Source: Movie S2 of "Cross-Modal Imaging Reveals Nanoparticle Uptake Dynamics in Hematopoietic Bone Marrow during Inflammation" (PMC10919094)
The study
The authors inject fluorescent cross-linked iron oxide nanoparticles (CLIO-AF647) into mice with different degrees of inflammation and follow them in the bone marrow by MRI, fluorescence imaging and microscopy.

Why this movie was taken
It is one of three matching movies (control, LPS, diabetic plus LPS) filmed about 10 min after intravenous CLIO-AF647. This one should be the LPS group: a living Cx3cr1-GFP/+ mouse given lipopolysaccharide in the thigh muscle the day before. Intravital confocal view of the skull (calvaria) marrow, single panel. Green: Cx3cr1-GFP cells, mainly monocytes/macrophages. Red: blood vessel endothelium, labelled with injected anti-CD31 antibody. White: CLIO-AF647 particles. 34 frames; the printed clock runs 00:00 to 04:32, probably min:s, though units are not given and the methods' stated rate (1.89 frames per second) does not match. Scale bar 50 µm; field about 425 µm wide.

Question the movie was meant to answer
Soon after injection, where are the nanoparticles relative to vessels and Cx3cr1-GFP cells, and how, if at all, do they move?

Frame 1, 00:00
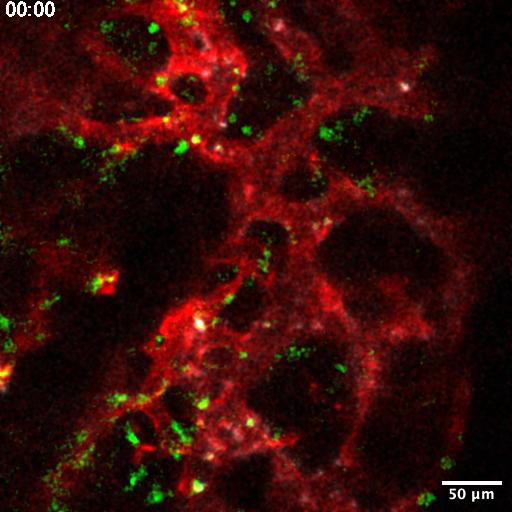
The bone marrow of the skull is drained by sinusoids, wide, thin-walled and slow-flowing venous channels that join into a net. Here CD31 antibody outlines that net, and the unlabelled islands between the channels are probably cords of blood-forming tissue, with some bone or fat. Maturing leukocytes normally cross the sinusoid wall to reach the blood, while sinusoidal endothelium and macrophages clear particles from it. In other work, LPS drives monocytes out of the marrow and activates endothelium and phagocytes. The experiment asks whether CLIO-AF647, about ten minutes after injection, is still circulating, sticking to the wall, being taken up or leaking out.

At this moment most of the CLIO appears to be still within the vessels: a faint, patchy haze overlies the sinusoids, while the islands show almost none. A few compact CLIO spots sit in or against the vessels, and some coincide with Cx3cr1-GFP cells, which suggests early capture by monocytes or macrophages. One optical plane cannot separate uptake from a particle lying against a cell, or from endothelial uptake. Many Cx3cr1-GFP cells line the vessels, some rounded and some irregular, and others lie within the islands. A still frame cannot show which are resident, crawling or carried by blood.

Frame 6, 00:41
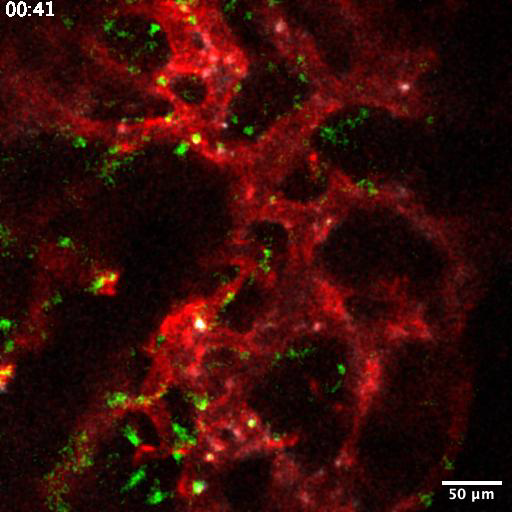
Over these 41 seconds the marrow holds most of its CLIO in place, while a Cx3cr1-GFP cell probably arrives from the blood. The bright compact spots, including the brightest one on a Cx3cr1-GFP cell in the sinusoid wall, stay within about 1 µm, so these particles are held against the flow, by uptake or by adhesion. One spot near the upper junction, with faint GFP beside it, shifts about 3 µm along its sinusoid, too little yet to call crawling. Free particles would be carried well beyond one cell length between frames and could only add to the diffuse haze. That haze persists within the vessels and the islands stay nearly dark, so no leakage is visible yet.

At 00:33 a compact Cx3cr1-GFP signal appears in the central sinusoid, between two small islands, where there was none before, and it is still there at 00:41. The CD31 pattern stays equally sharp, so a general focus shift is unlikely, and a monocyte attaching from the blood fits better. Most other Cx3cr1-GFP cells keep their positions. Monocytes patrolling small vessels elsewhere cover about 9 to 17 µm per minute (PMC5742122), which should be detectable here, so these cells are probably resident or firmly attached. Their outlines fluctuate from frame to frame, and weak signal could explain that as well as protrusions.

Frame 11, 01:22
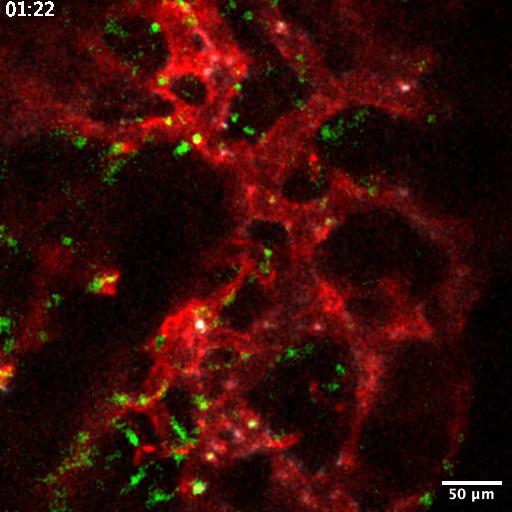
The marrow stays in much the same holding state: most Cx3cr1-GFP cells and CLIO spots keep their places and no CLIO enters an island. The exception is the CLIO spot near the upper junction, which has now moved about 6 µm along its sinusoid since the start, roughly 4 µm per minute. That is far too slow for flow, so it is probably carried by a crawling cell or dragged along the wall. Faint GFP flickers beside it without covering it steadily. The brightest CLIO-laden cell in the sinusoid wall keeps both its place and its load, so capture there is stable for at least 80 seconds, though this does not show whether the particles are inside the cell.

The Cx3cr1-GFP cell that appeared in the central sinusoid at 00:33 has stayed for about 50 seconds, which supports attachment rather than passage. Weak CLIO overlaps it in several frames, so it may be picking up or already carrying a little.

Location seems to decide which cells carry CLIO. Several compact Cx3cr1-GFP cells on the sinusoids overlap with CLIO, whereas the irregular cells within the islands show none. Island cells may be just as phagocytic but, with no visible leak, probably have little access to particles yet. Their patchy outlines, perhaps thin macrophage processes, change back and forth without net displacement, so they give no firm evidence of probing.

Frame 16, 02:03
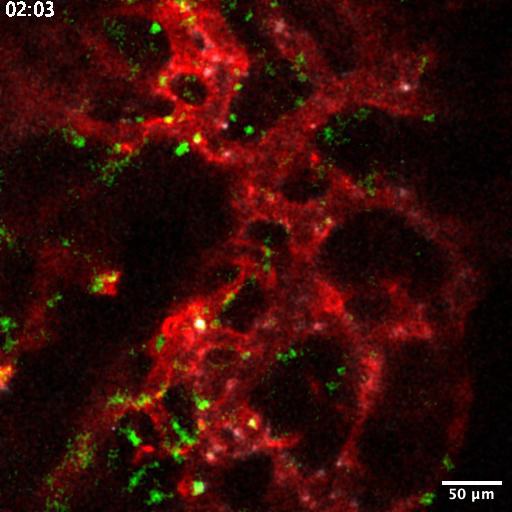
The marrow keeps holding most of its CLIO, and Cx3cr1-GFP cells are not the only candidates for what holds it. Several CLIO spots along the upper sinusoids and their side branch have no clear GFP signal, yet they stay in place as firmly as the brightest CLIO-laden GFP cell. Sinusoidal endothelium, which takes up circulating material through scavenger receptors such as stabilin-1 in other work (PMC5763786), could hold them, as could macrophages with little Cx3cr1-GFP. Particles stuck to the wall would look the same.

Where CLIO and GFP do coincide, the match is not always steady. At one spot in the lower sinusoid cluster the GFP signal comes and goes and is nearly lost by 02:03, while the CLIO remains. Weak, fluctuating GFP is likelier than a cell leaving its cargo behind. Other sites, including two in the same lower region, keep both signals throughout, so several vessel-associated cells do overlap with CLIO.

The CLIO spot near the upper junction keeps creeping and is now about 9 µm from where it began; the faint GFP that flickered beside it is nearly gone. The Cx3cr1-GFP cell in the central sinusoid has stayed for 90 seconds, shifting only a few micrometres. The islands remain almost free of CLIO, so leakage is still not detectable after two minutes.

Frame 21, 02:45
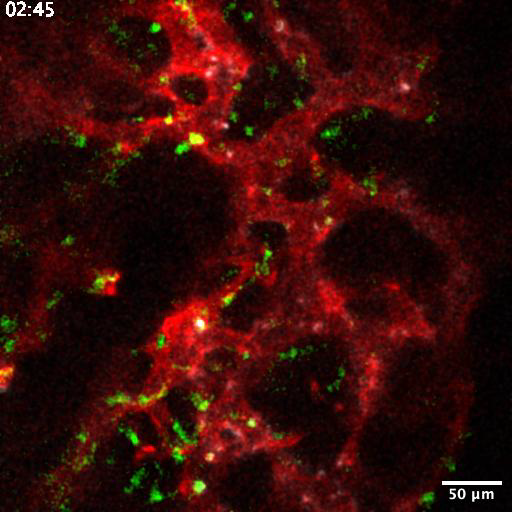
A Cx3cr1-GFP cell has probably just arrived at the wall of the upper sinusoid junction and docked against a cell already there. A small round GFP-positive cell about 8 µm wide, overlapping a small CLIO spot, had held this site since the start, beside a larger GFP cell at the vessel edge. At 02:20 a second compact signal appears about 16 µm away, and by 02:28 it is gone and the signal at the site has more than doubled in area and stays so to 02:45. Its total GFP is close to the sum of the small cell and the newcomer, while the larger cell beside them hardly changes, so arrival fits better than a cell brightening in focus. The newcomer covered some 13 to 15 µm in 8 seconds, nearly 2 µm per second, too fast for crawling but plausible for rolling or brief detachment before arrest. Monocytes roll and arrest on selectins and integrin ligands, which LPS raises on endothelium in other work.

The newcomer itself carries no obvious CLIO, so particle capture does not seem to drive this stop.

The Cx3cr1-GFP cell in the central sinusoid now lies about 6 µm from where it first attached, so it has begun to crawl, and the CLIO spot near the upper junction creeps on. Most other CLIO stays fixed and the islands remain nearly free of it. GFP has returned at the lower CLIO spot that had almost lost it, so that cell had not left.

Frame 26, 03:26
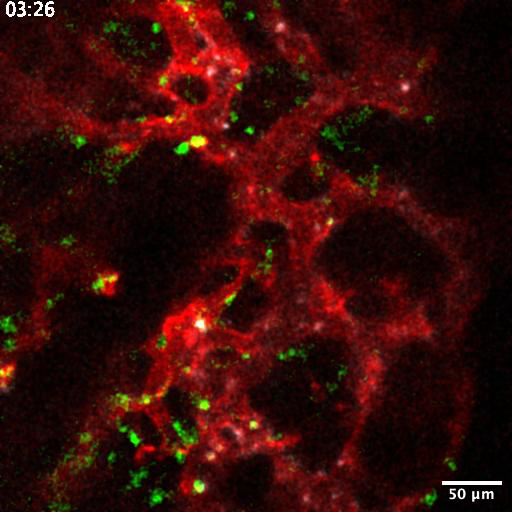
The Cx3cr1-GFP cell that probably arrived at the upper sinusoid junction now looks firmly arrested against the small cell it joined. For nearly a minute the pair has held together, shifting by only about 2 to 3 µm along the wall while the larger GFP cell beside them keeps its place. Rolling would have carried the newcomer away, and patrolling at the speed seen in other small vessels would have taken it about 9 to 17 µm (PMC5742122). Integrins probably hold it. It may be preparing to crawl or cross the wall, but neither is visible, and this movie alone cannot tie the arrest to LPS. CLIO at this site stays with the small cell, and the newcomer shows no clear load of its own, so sitting against the blood stream is not enough to load a cell within a minute.

Another Cx3cr1-GFP cell has probably settled in the upper sinusoid, about 15 µm from a strong GFP-free CLIO spot. Its signal is barely present at 02:45, emerges by 02:53 and remains to 03:26, so it is a slower entry than the one at the junction, perhaps a cell crawling into the plane.

The CLIO spot near the upper junction has now crept about 12 µm in all, with no clear GFP on it. Most other spots remain fixed, with or without GFP, and the islands stay nearly free of CLIO. Island cells look compact, then spread, without net displacement; the CD31 pattern stays sharp, so weak GFP explains this better than a focus shift.

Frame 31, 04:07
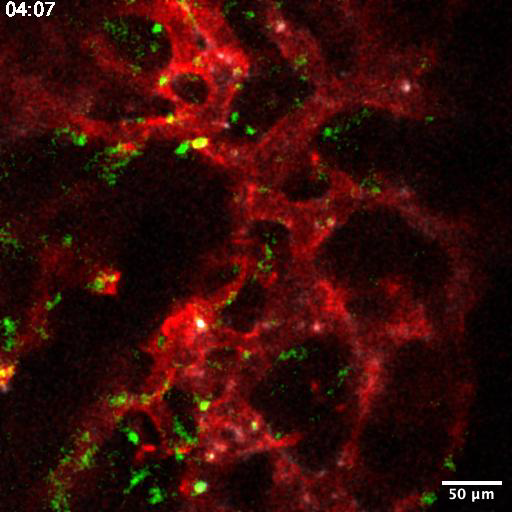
The upper sinusoid has just lost most of one of its strong CLIO spots. This GFP-free spot held its place from the start, brightened and lengthened slightly by 03:42, and at 03:51 has fallen in one 8-second step to about a quarter of its signal. CLIO spots within 10 to 20 µm stay bright, so a focus change is unlikely; the load has probably detached into the blood or left with the cell carrying it, although no CLIO is seen travelling away. Retention here is therefore reversible at some sites.

The sinusoids probably also carry Cx3cr1-GFP cells in the blood past those held at the wall. At 03:51 a compact GFP signal about the size of a leukocyte appears in the lower sinusoid cluster, near a fixed CLIO-bearing spot, and is gone 8 seconds later. Another appears at 03:59 in the upper sinusoid, about 9 µm from the lost CLIO, and is gone by 04:07; it came after the loss, so it is unlikely to have removed that CLIO. Crawling is too slow for such visits, so brief tethering or slow passage fits better.

The newcomer at the upper junction has stayed with its partner for over 90 seconds, the pair inching about 4 µm along the wall, which suggests that adhesion is selective: some cells hold and others pass. The crawling cell in the central sinusoid has now gone about 11 µm from where it attached. The CLIO spot near the upper junction is about 14 µm from its start but fainter. Most other CLIO remains fixed and the islands stay nearly free of it.

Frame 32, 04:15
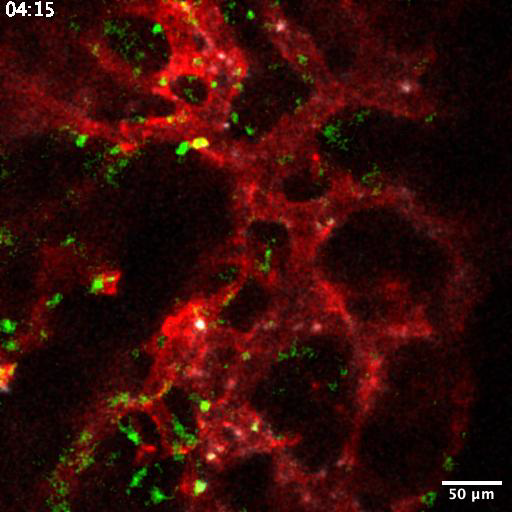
The sinusoids probably show one more passing cell in these 8 seconds, while the rest of the marrow mostly holds. A compact Cx3cr1-GFP signal about 5 µm wide appears in the sinusoid beside the small upper island, where there was no GFP 8 seconds before. Like the signals at 03:51 and 03:59 it lies over a vessel and arises from almost nothing. No signal of this kind has arisen so abruptly inside an island, where the GFP only flickers around cells already there, and the CD31 pattern stays sharp. A cell carried or tethered in the blood therefore fits better than a focus shift, although one frame cannot show its path.

The newcomer and its partner at the upper junction are steadier: they have stayed together for over 100 seconds, with CLIO still on the partner's side, which supports firm adhesion.

The upper sinusoid's lost CLIO spot has not recovered. At the central sinusoid, a CLIO spot keeps its place while the GFP beside it weakens, so overlap there is not proof of uptake. The brightest CLIO-laden cell keeps its load, and the islands remain nearly free of CLIO.

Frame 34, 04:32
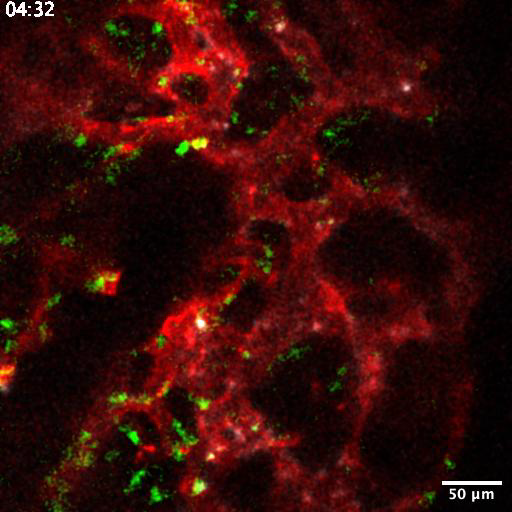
The marrow ends the movie still holding most of its CLIO. The brightest CLIO-laden cell and most vessel-associated spots stay in place and the islands remain nearly free of CLIO, but the strong upper-sinusoid spot lost at 03:51 has not returned, and the spot that crept from near the upper junction is now faint and has stopped advancing. About four and a half minutes therefore show stable retention at most sites, by uptake or adhesion, with slow movement or loss at a few and no detectable leakage. A faint haze persists in the vessels, but this movie cannot tell circulating CLIO from CLIO coating the wall.

The compact Cx3cr1-GFP signal beside the small upper island is gone by 04:24, so it was not a lasting arrest. The cell that settled in the upper sinusoid around 02:53 is still there, so not all arrivals are brief.

The newcomer at the upper junction has now held for about two minutes against its small partner, which still overlaps CLIO while the newcomer shows no clear load. The pair's strong CD31 overlap need not come only from the wall: monocytes carry CD31 too, and injected anti-CD31 is known to label some blood cells, including neutrophils (PMC5742122). The larger cell beside them shows little CD31 and may lie just outside the lumen, though one plane cannot settle this.

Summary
Marrow sinusoids carry slow blood past a thin wall where endothelium and phagocytes can capture particles and leukocytes can attach. From 00:00, CLIO formed a faint haze over the CD31-outlined vessels, plus compact spots. Most spots, including the brightest on a Cx3cr1-GFP cell, held their place to 04:32. Most GFP cells also stayed put, and flickering outlines probably reflect weak signal, since the CD31 pattern stayed equally sharp.

Against this background a few cells and particles moved. A GFP cell appeared in the central sinusoid at 00:33, stayed, then crawled about 11 µm by 04:07. At 02:20 another appeared near the upper junction and by 02:28 had probably docked against a small CLIO-bearing GFP cell already there; the pair held together to the end, inching about 4 µm along the wall. A third settled in the upper sinusoid from about 02:53. Brief GFP signals at 03:51, 03:59 and 04:15, all over vessels, are probably passing cells. One strong CLIO spot in the upper sinusoid lost about three quarters of its signal between 03:42 and 03:51.

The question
Partly answered. Soon after injection, CLIO lies mainly in or against the sinusoids. Some spots overlap Cx3cr1-GFP cells, while more than half of the 30 strongest have no clear GFP. The brightest CLIO-laden cell keeps its load from 00:00 to 04:32, and CLIO in the islands stays low and does not rise, so leakage is not detectable in this plane. Most spots do not travel. One near the upper junction creeps about 13 µm, too slowly for free flow, and one is lost abruptly. One plane cannot separate uptake from adhesion or circulating haze from wall coating. In the companion movie that should be the control, only about a third of CLIO spots are found again within about 3 µm 8 seconds later, against about four fifths here and in the movie that should be diabetic plus LPS. That suggests stronger retention with inflammation, but the groups are inferred from file order, each movie is a single field, and image quality differs.

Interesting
1. The creeping CLIO spot near the upper junction covers roughly 3 µm per minute, slower than monocytes patrolling small vessels elsewhere (about 9 to 17 µm per minute, PMC5742122). Faint GFP flickered beside it until about 02:00, then it moved on without clear GFP. A crawling phagocyte with little Cx3cr1-GFP, perhaps a neutrophil, might carry it. Confidence is good that it moves, because its track is smooth and neighbouring spots stay fixed, but low for the carrier. Fast z-stacks with Ly6G and Ly6C labelling would test this.

2. Fixed CLIO without GFP on the upper sinusoids suggests that endothelium or GFP-low macrophages share the capture, and the sudden loss at 03:51 suggests that some of it is only held at the surface or by a cell that can leave. I am confident that most spots persist and that one was lost, but not which cell holds them. Staining for stabilin-2 and F4/80, with high-resolution sections, could identify it; blocking scavenger receptors would test the mechanism.

3. The docking at the upper junction joins a cell without clear CLIO to one that overlaps CLIO, and the pair's total GFP is close to the sum of the two. Both overlap strong CD31, while the larger GFP cell beside them does not. The pair may face blood while the other sits outside the wall, or they may differ in CD31 expression. Confidence is moderate to high for the arrival and low for the cause of the CD31 difference. A lumen dye, three-dimensional imaging and an isotype-control antibody would help to distinguish these.

